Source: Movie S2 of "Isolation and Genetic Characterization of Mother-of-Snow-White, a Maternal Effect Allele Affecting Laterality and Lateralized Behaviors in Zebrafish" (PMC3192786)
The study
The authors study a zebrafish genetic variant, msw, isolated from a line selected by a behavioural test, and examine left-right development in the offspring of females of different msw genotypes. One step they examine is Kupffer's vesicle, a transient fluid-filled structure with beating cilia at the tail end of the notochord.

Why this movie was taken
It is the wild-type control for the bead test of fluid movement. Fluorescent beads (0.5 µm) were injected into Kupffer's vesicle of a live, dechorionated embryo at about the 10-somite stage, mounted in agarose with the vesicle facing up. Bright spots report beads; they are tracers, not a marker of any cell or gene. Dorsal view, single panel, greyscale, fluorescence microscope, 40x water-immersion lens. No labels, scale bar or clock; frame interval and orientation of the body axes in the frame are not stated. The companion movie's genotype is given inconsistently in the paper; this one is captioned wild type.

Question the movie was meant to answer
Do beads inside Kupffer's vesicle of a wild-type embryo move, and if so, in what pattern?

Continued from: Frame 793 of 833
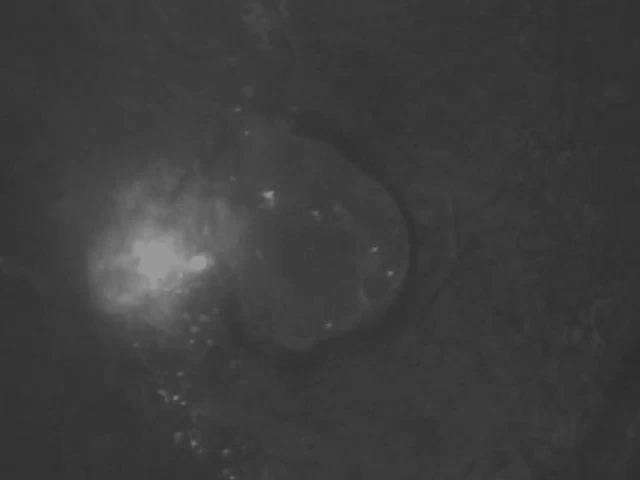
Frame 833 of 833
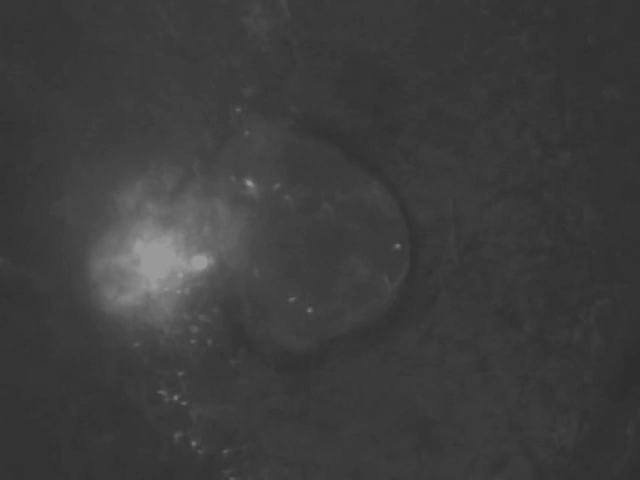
Kupffer's vesicle is still circulating its fluid counterclockwise as the movie ends. The bright injection-side spot drifts toward the injection mass and leaves another bead behind, so it was overlapping beads or a loose clump; slow shear near the core could separate them. Lower down, a bead appears, hovers, then sinks slightly, with a second appearing farther toward the far side, consistent with the inner loop's lower turn.

On the far side, the inner climbing bead keeps rising straight toward the upper wall and fades there. The bead that had slipped backward stays at the wall and edges slightly farther back, while another arrives from the interior, drifts outward to the wall ahead of it and slows to a creep in the forward direction. Two neighbouring beads behaving so differently at the wall suggest local flow or weak contact with the lining rather than drag alone, which would only slow them.

Persistent, shared rotation answers the question: wild-type beads follow an organized, uneven vortex, best explained by the unseen cilia. Downstream left-right signaling is not tested here, and without a frame interval or stated axes, speed and left-right bias remain unknown.

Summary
Kupffer's vesicle is a closed, fluid-filled epithelial sac. From other work, rotating cilia on its lining drive a directional flow that the lining senses, breaking left-right symmetry upstream of dand5 and Nodal. Here the vesicle stays inflated throughout, and beads report its fluid. Counterclockwise circulation is evident by frame 31 and persists to frame 833, with the typical pace on the climbing side changing by only about 12% between quarters of the movie. Beads climb the side opposite the injection mass and bend back toward it, repeatedly following similar routes (frames 111, 301, 525). Returning beads cross the lower lumen from the start (frames 1–31), an inner bead turns slowly there (145–245), and the limb beside the injection mass is followed from about 365 to 455 and again in 577–617. Fluid moves unevenly: a slow core lies off-center, about a quarter of the lumen's width from the injection side in this view; beads are roughly one and a half to two times faster in the upper part of the climb than low in it; and those against the far wall usually creep, stall or slip backward. Beads repeatedly sharpen and fade, so the path probably also runs through depth. Outside beads shift only slightly, so embryo drift cannot explain the circulation.

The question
Yes: beads in this wild-type vesicle move in a persistent, shared counterclockwise vortex, as seen in the movie's orientation. The movie answers this clearly for one embryo. Frames 1–31 show the shared direction, 111 and 301 the repeated route, 361–433 and 577–617 the return limb, and 793–833 its persistence. No single bead was followed with certain identity around a full circuit, so the loop is assembled from overlapping tracks. Ciliary driving is the best explanation but is inferred, since cilia are unseen. The movie only partly resolves the finer pattern: absolute speed, three-dimensional path and left-right bias remain unknown. It cannot test msw's effect or later asymmetry.

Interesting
First, beads often accelerate where they rise and turn back toward the injection side (frames 269–361, 433–525, 577–617), and some returning beads run equally fast along the lower wall. Locally dense or strongly tilted cilia could drive such stretches, though lumen shape or depth could too. In other embryos cilia are about four times denser at the anterior pole [PMC5544429] and flow is about 40% faster anteriorly [PMC4980428], but the axes are unstated here. Confidence is high that speed varies, low on its cause. Three-dimensional tracking, followed by acetylated-tubulin staining and cilium mapping in the same embryo, would test it.

Second, the slow core is off-center toward the injection side, and beads change focus along their route. Other work places the vortex center toward the anterior and finds that crowded anterior-dorsal cilia can displace it; a tilted axis would also move beads through depth, although a modelling study reports that this is not seen in experiments [PMC4980428]. Confidence is moderate for the offset in this view and low for the tilt, because depth is unmeasured and glare hides part of that side. Fast light-sheet tracking with body axes marked would resolve it.

Third, beads at the far wall creep, stall and twice slip backward at nearly the same place (frames 177–217 and 781–833). A local eddy from ciliary return strokes would explain the shared site; drag explains the slowness but not the reversal, and weak adhesion could hold beads there. Slow motion is fairly certain; its cause is not. High-speed imaging of labelled cilia with non-stick beads, compared with embryos whose cilia are immotile, would separate these causes.

